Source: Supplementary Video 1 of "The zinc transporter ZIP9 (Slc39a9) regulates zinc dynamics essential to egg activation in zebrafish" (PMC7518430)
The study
The authors made zebrafish mutant for the zinc transporter ZIP9 (Slc39a9) and compared eggs of mutant and wildtype females, including zinc inside and outside the egg around activation.

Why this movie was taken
It is the wildtype example for intracellular zinc; a separate movie shows a mutant egg. A mature egg stripped from an anaesthetised female was held unactivated (meiosis II arrest) in buffer, loaded with FluoZin-3 AM (green, a cell-permeant indicator that fluoresces with free zinc), washed and placed on a dish. A 15 µl drop of water was added to activate it, and imaging began after the drop was added. Single panel, one egg, green channel only, on a Nikon Eclipse Ti2 microscope. Images were taken every 20 s for about 10 min; the printed clock (lower left) runs from 0:00 to about 9:40, and the file contains repeated frames. Scale bar (red, lower right) 100 µm.

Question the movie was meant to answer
Where is the intracellular zinc signal in a wildtype egg, and does its distribution or intensity change after activation?

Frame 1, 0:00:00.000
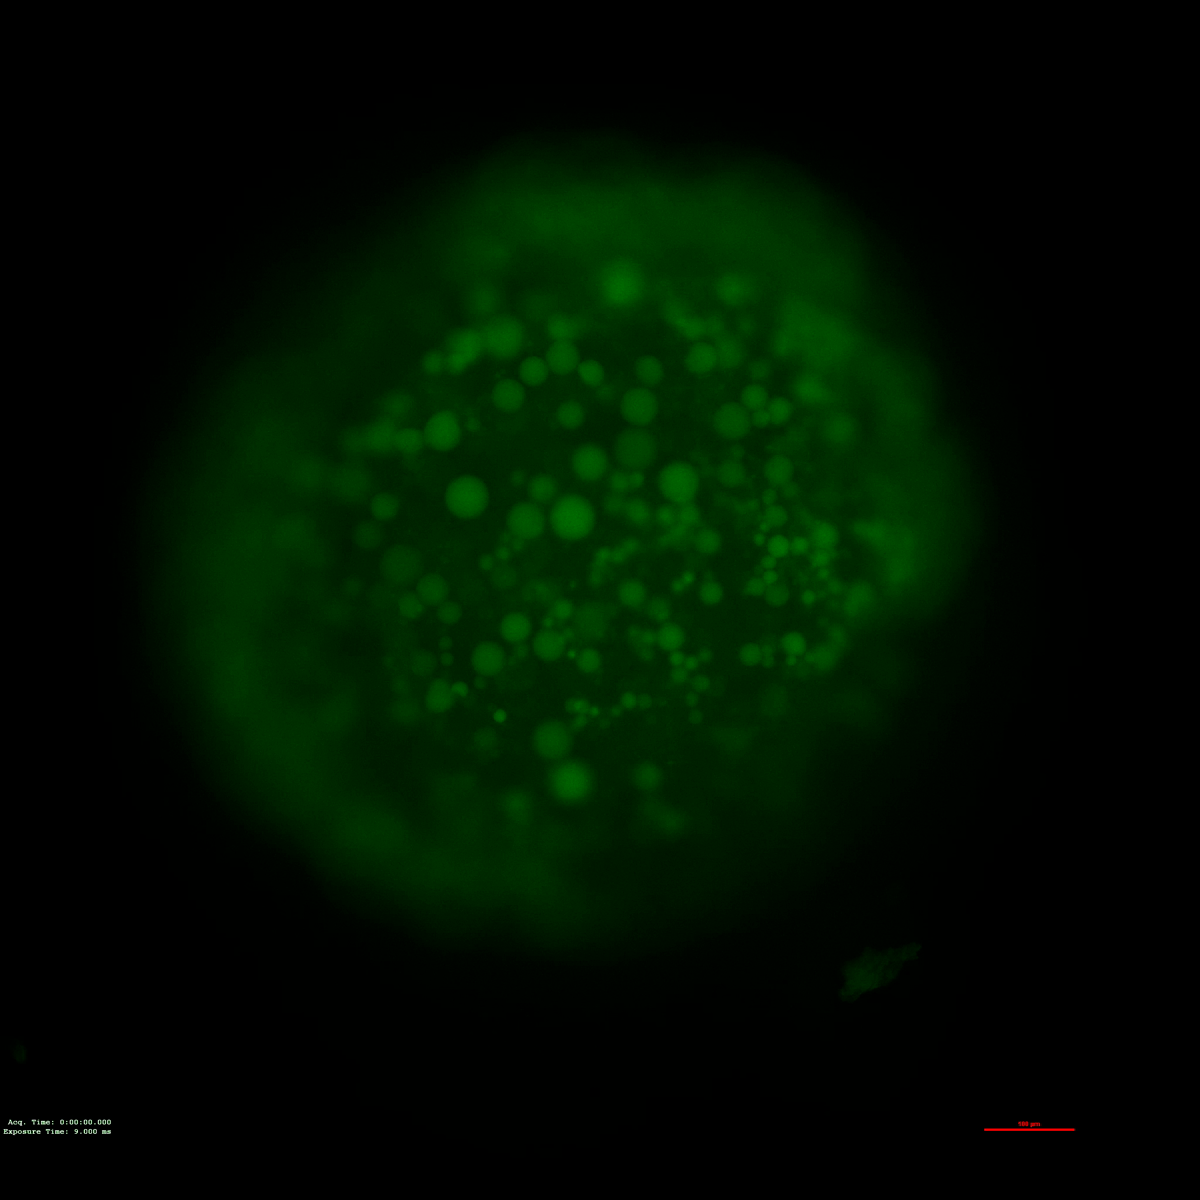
The zebrafish egg is a single large, yolk-filled cell arrested in meiosis II, enclosed in a chorion, with secretory cortical granules (cortical alveoli) beneath its plasma membrane. Zebrafish eggs can be activated by water without sperm: a calcium rise drives granule exocytosis, the chorion lifts, meiosis resumes and cytoplasm streams toward the animal pole to form the blastodisc. In mammalian eggs, high zinc helps maintain arrest, and activation expels zinc from cortical vesicles as "zinc sparks"; activated zebrafish eggs release zinc too (PMC7423145). This wildtype egg tests where labile zinc is stored in fish and whether those stores move or empty; ZIP9 could affect how much zinc they hold.

At the first image the egg's sharpest FluoZin-3 signal is in well over a hundred round compartments, from under 10 µm to about 45 µm across, set in darker surroundings. They are the brightest objects, but most of the total light comes from the diffuse glow around them. Their shape and size suit cortical granules seen face-on, though some could be yolk globules. Small ones cluster on one flank. The broad peripheral glow is probably out-of-focus cortex, so it need not mean richer zinc there. Many compartments are still intact and no lifted chorion is evident, so the egg looks unactivated or only just activated; water is already present. Brightness reflects trapped dye as well as free zinc, so change over time will be more telling.

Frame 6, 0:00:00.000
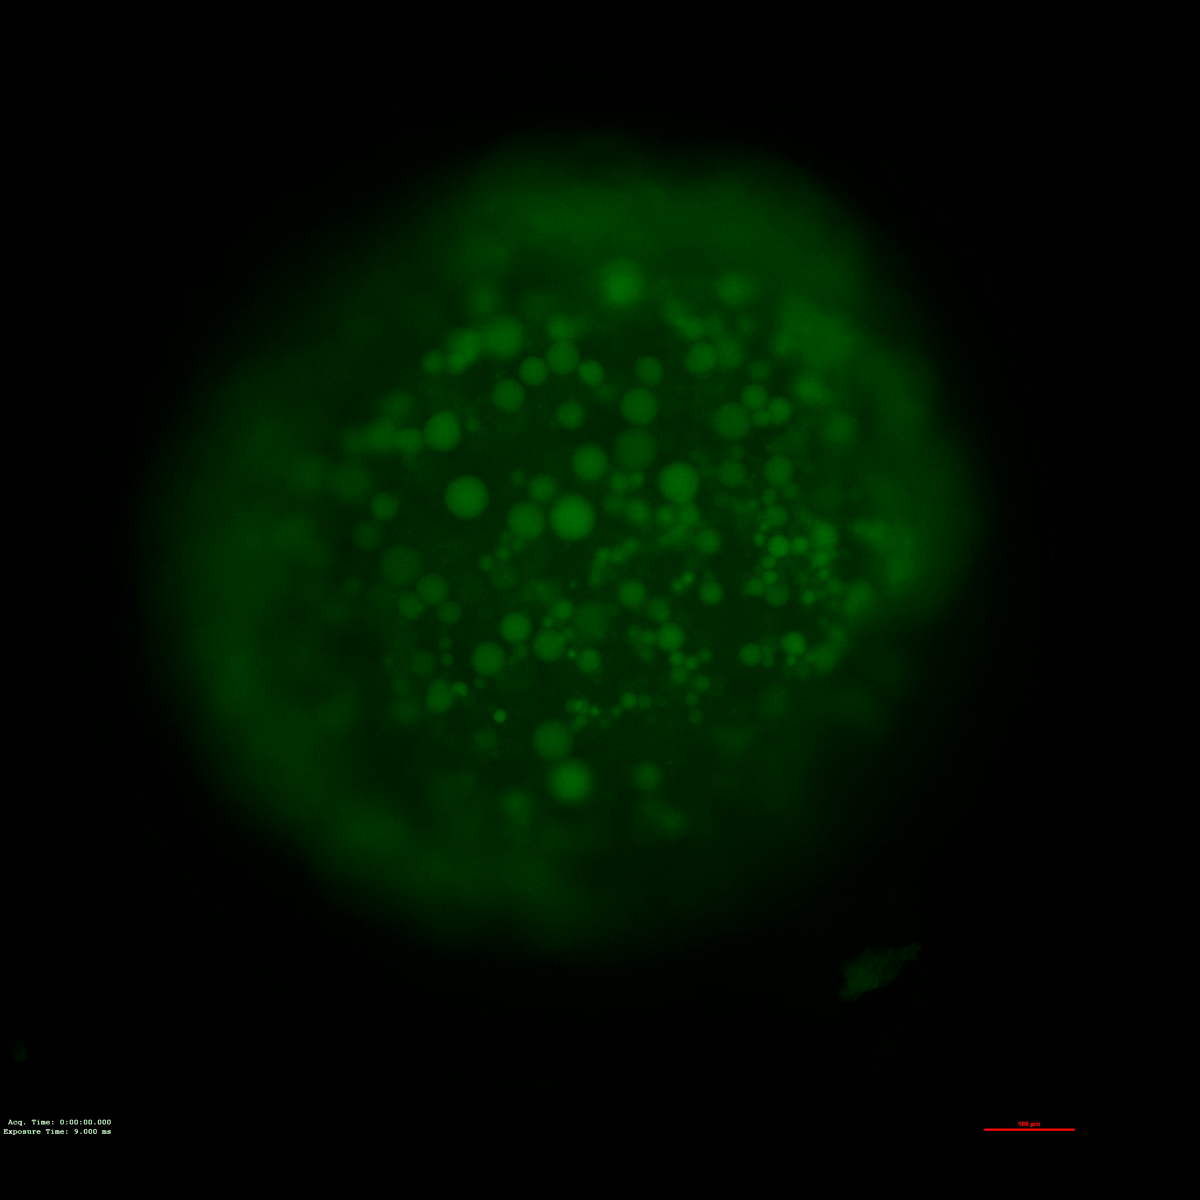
The egg has had no time to change: the clock still reads 0:00, so this is the same exposure repeated, and every FluoZin-3-bright compartment keeps its place, size and brightness. This stillness therefore says nothing about whether the zinc stores are stable or whether the egg is slow to respond to water. The image remains the baseline for zinc held in intact compartments. The first real test comes with the next exposure, about 20 s later. If these compartments are cortical granules undergoing exocytosis, individual ones should disappear from the cortex, whereas yolk globules should persist.

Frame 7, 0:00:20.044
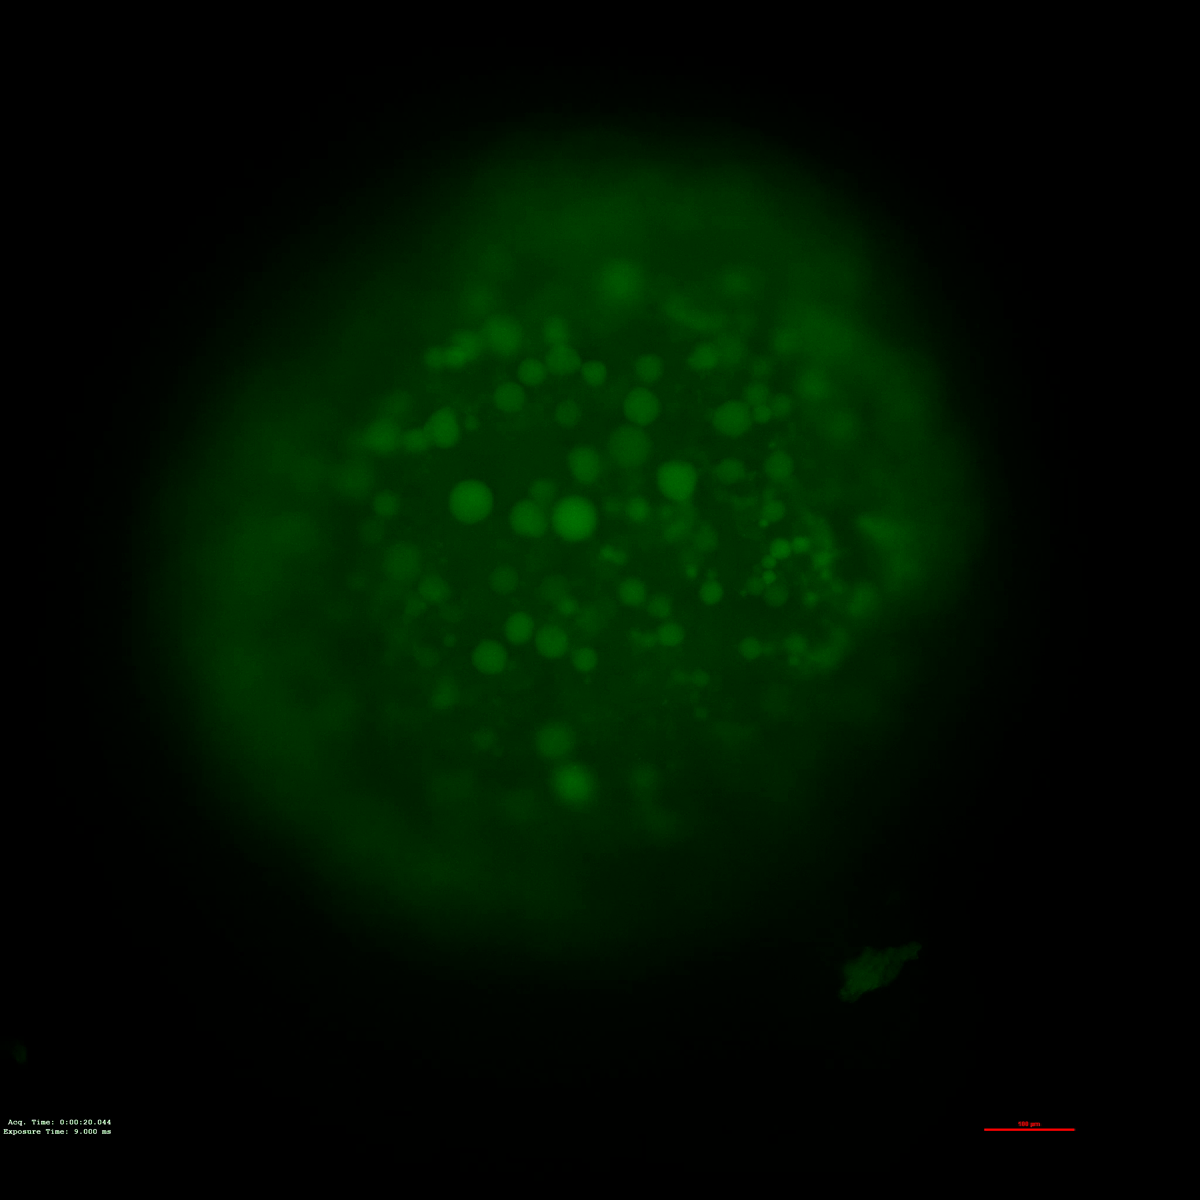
The egg has probably begun cortical granule exocytosis, losing zinc-bright compartments one by one rather than dimming evenly. Many small ones are gone or barely visible after 20 s, including a string in the lower part of the exposed surface and much of the flank cluster, while several of the largest keep their brightness and crisp outlines. Small granules may fuse sooner or simply empty faster. A few survivors look less round, perhaps because they are deforming or being overlapped by neighbours.

The darker ground between compartments has brightened slightly and the patchy periphery looks smoother. This could be zinc and dye spreading into the fluid under the chorion, but added blur would look similar. The egg surface shifting in depth could hide some small granules, yet sharp neighbours beside the losses argue against focus alone. This patchy loss favours cortical granules over yolk globules, though the survivors remain ambiguous.

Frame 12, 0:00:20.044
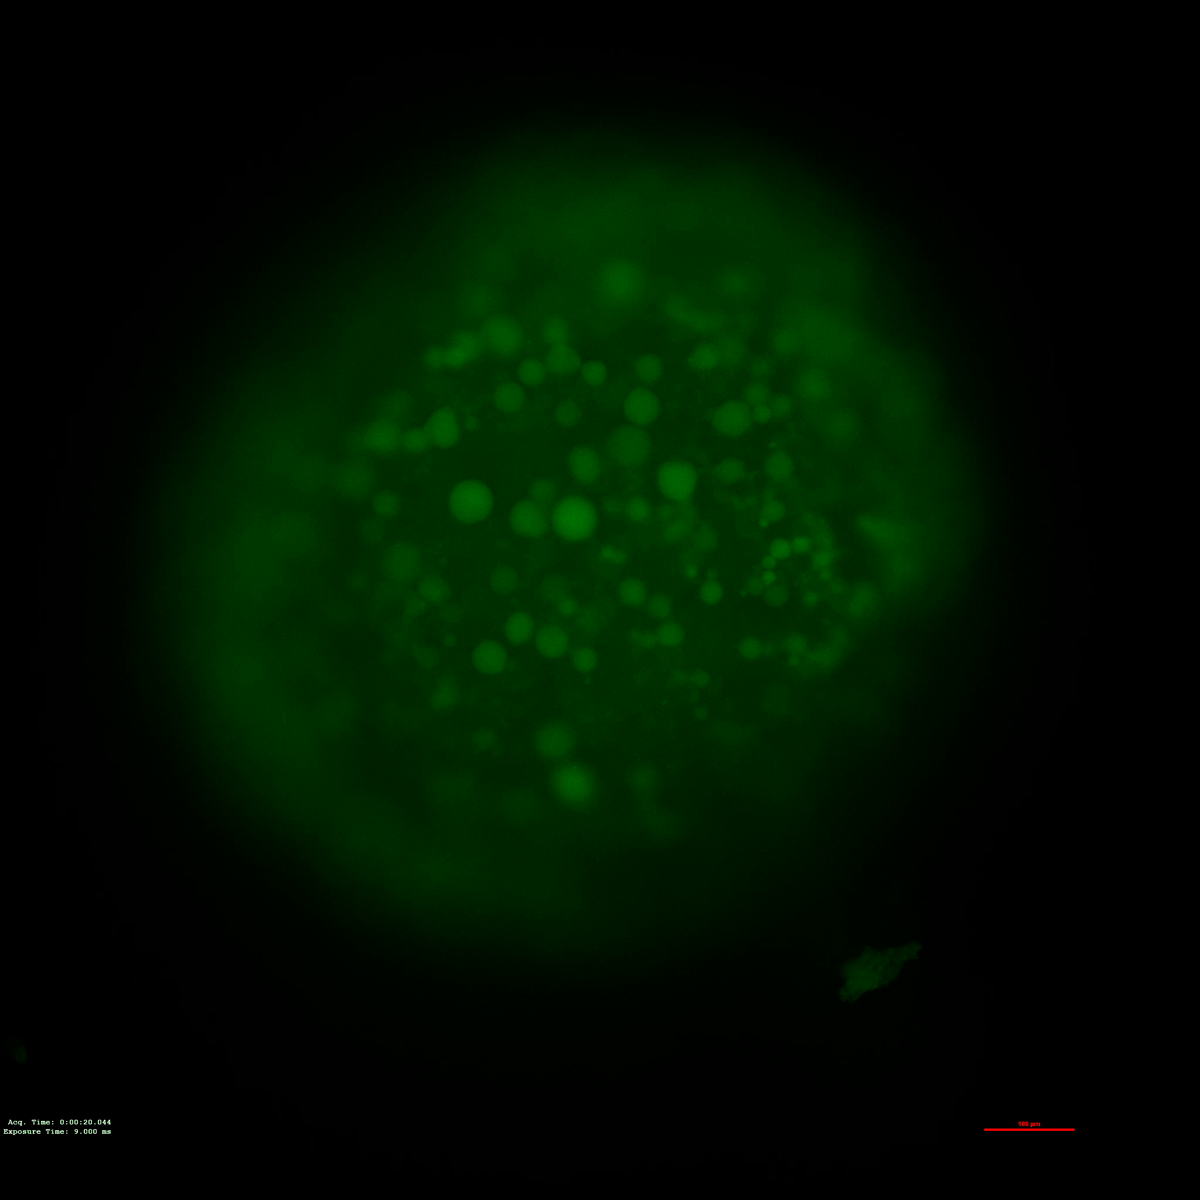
The egg shows no new activity here: the clock still reads 0:00:20, and this is the same exposure repeated, with every FluoZin-3-bright compartment keeping its place, size and brightness. The persistence of the large compartments therefore does not yet show that they resist release.

The images so far also cannot show how any one compartment empties. Fusion of a cortical granule with the plasma membrane and loss of its contents could easily fall within a 20 s gap, so a brief zinc release would be missed and only a vanished compartment recorded. In other work on zebrafish eggs, cortical granules do not all fuse at once but discharge over minutes, so a mixture of lost and intact compartments would be expected this early. Whether the large survivors are late-releasing granules or yolk globules remains open until later exposures.

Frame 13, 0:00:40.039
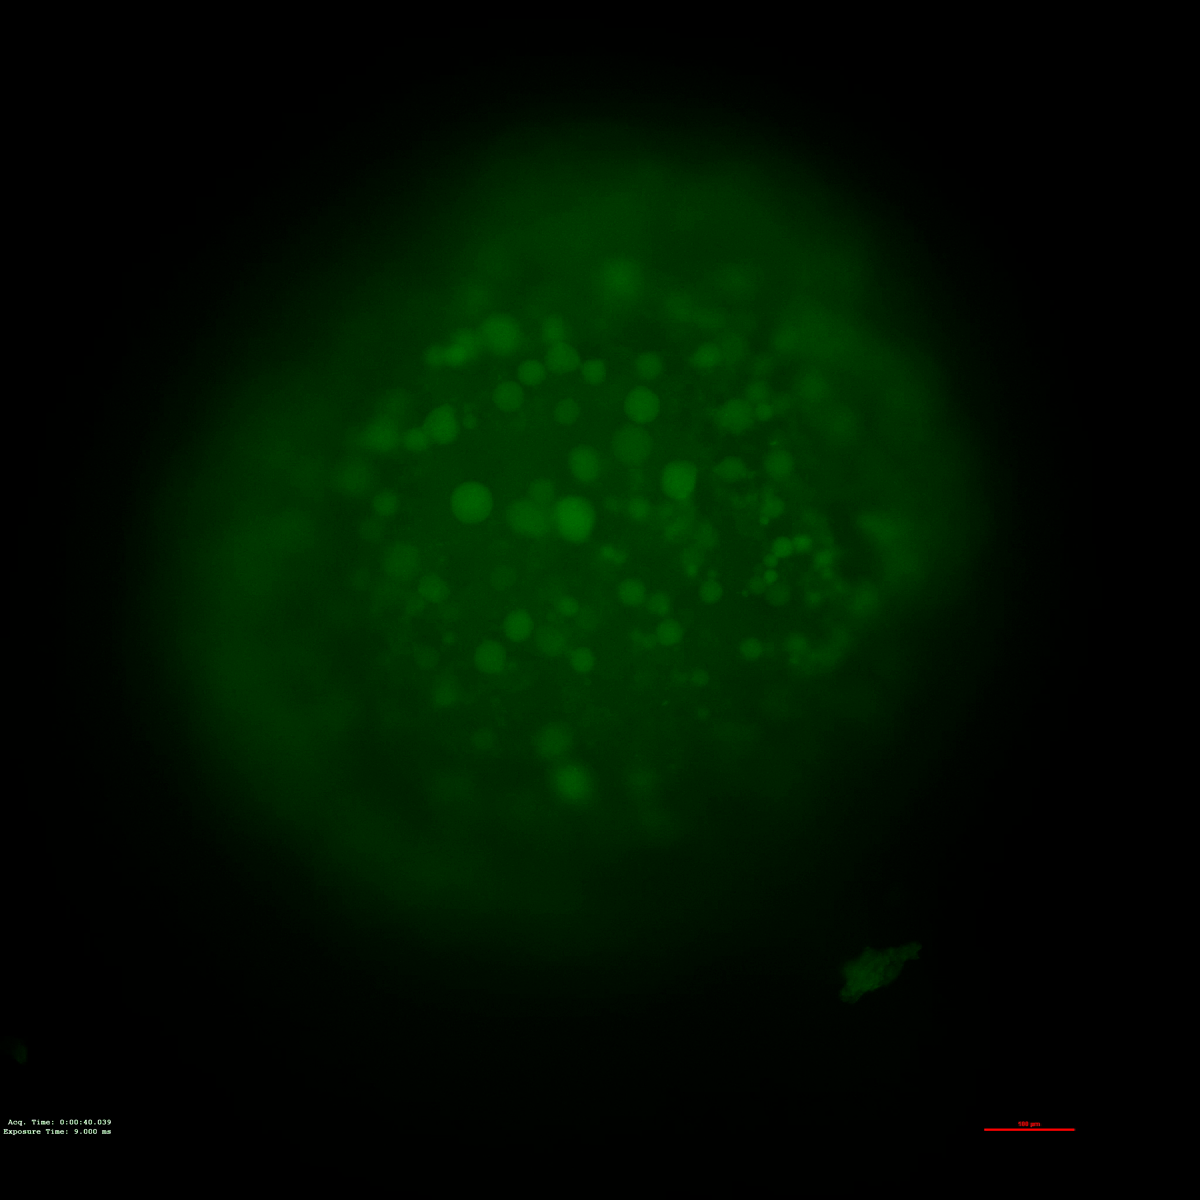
The egg keeps losing zinc-bright compartments one at a time, and the losses now include larger ones, though fewer change than in the first 20 s. One about 35 µm wide in the lower group loses nearly half its contrast and becomes a soft-edged patch while its neighbours stay crisp, and a fainter one nearby almost disappears. The large compartment beside the brightest central one also loses its outline and spreads into a wider, dimmer smear. These look like compartments caught partway through emptying, probably cortical granules that have fused with the plasma membrane and are spilling zinc and dye. A local move out of focus could look similar.

The ground between the central compartments brightens by about 15%, while the ground around the small flank cluster hardly changes. Contents released near the middle and not yet spread would give this local rise, though light from defocused compartments could add to it. Since most large compartments persist, size alone does not decide when one empties. The involvement of large ones weakens the yolk-globule alternative, but only for those that change. The small flank cluster mostly holds.

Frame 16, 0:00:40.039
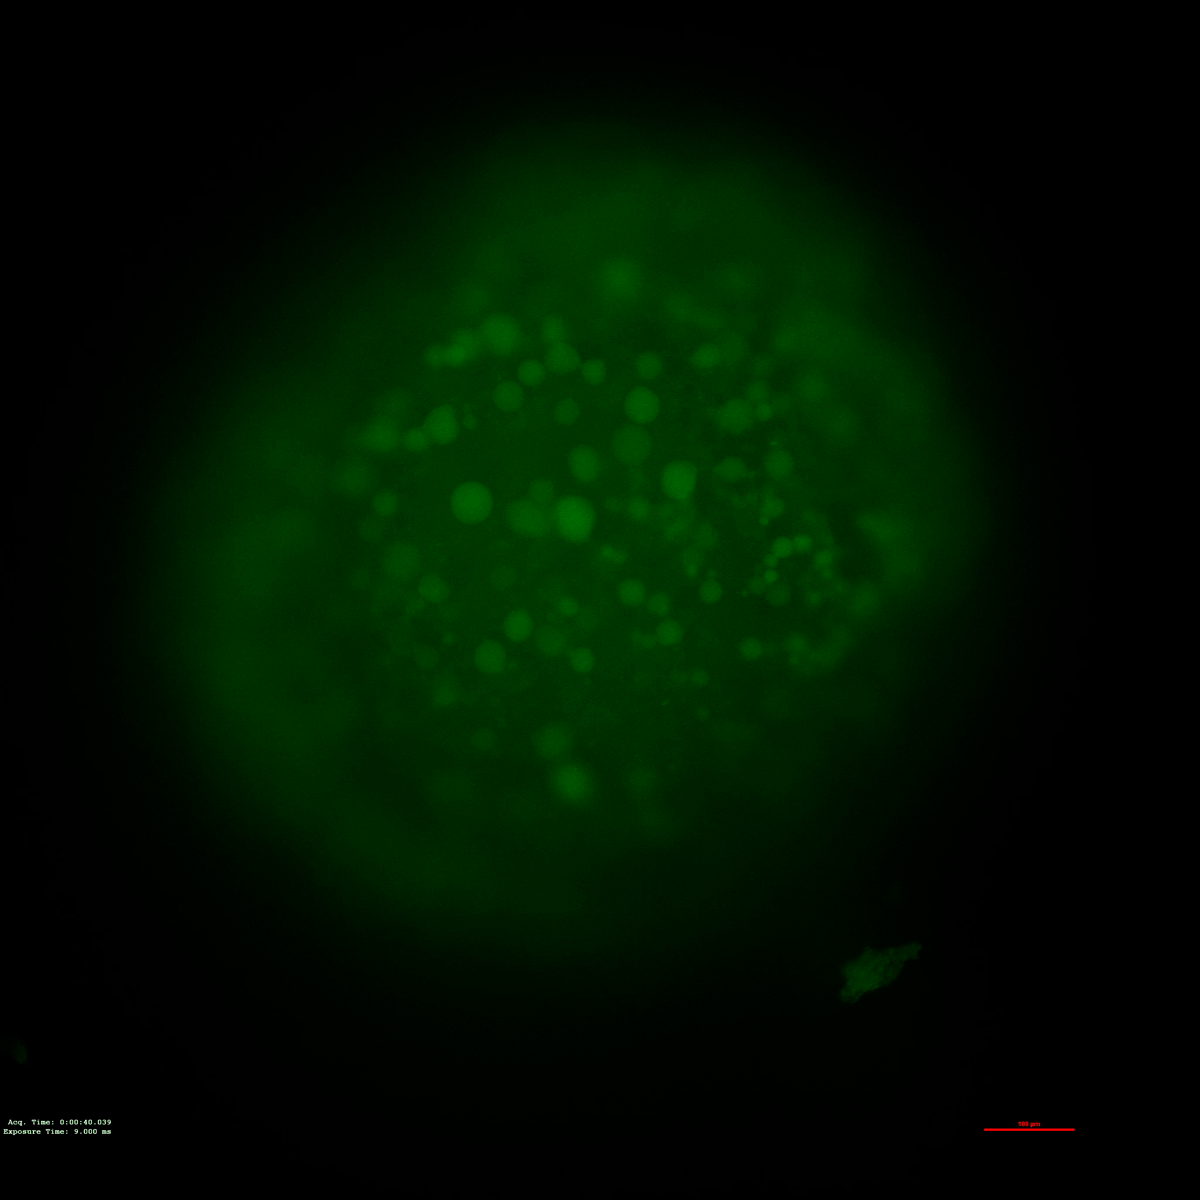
The egg does nothing new here: the clock still reads 0:00:40, and this is the same exposure repeated, with the FluoZin-3-bright compartments unchanged, including the two that looked partway through emptying. Their apparent pause is therefore not evidence that release has stalled.

The next exposure can test what those soft-edged patches are. A cortical granule that has opened to the outside should keep losing zinc and dye and not come back, because the egg cannot refill it within 20 s. A compartment that has only drifted out of focus, as the cortex shifts or contracts, could regain its sharp outline. Until then, calling them half-emptied granules remains a guess. The intact small flank cluster and the large central compartments are the stores to follow, since they would show whether exocytosis spreads across this part of the cortex or leaves some zinc behind.

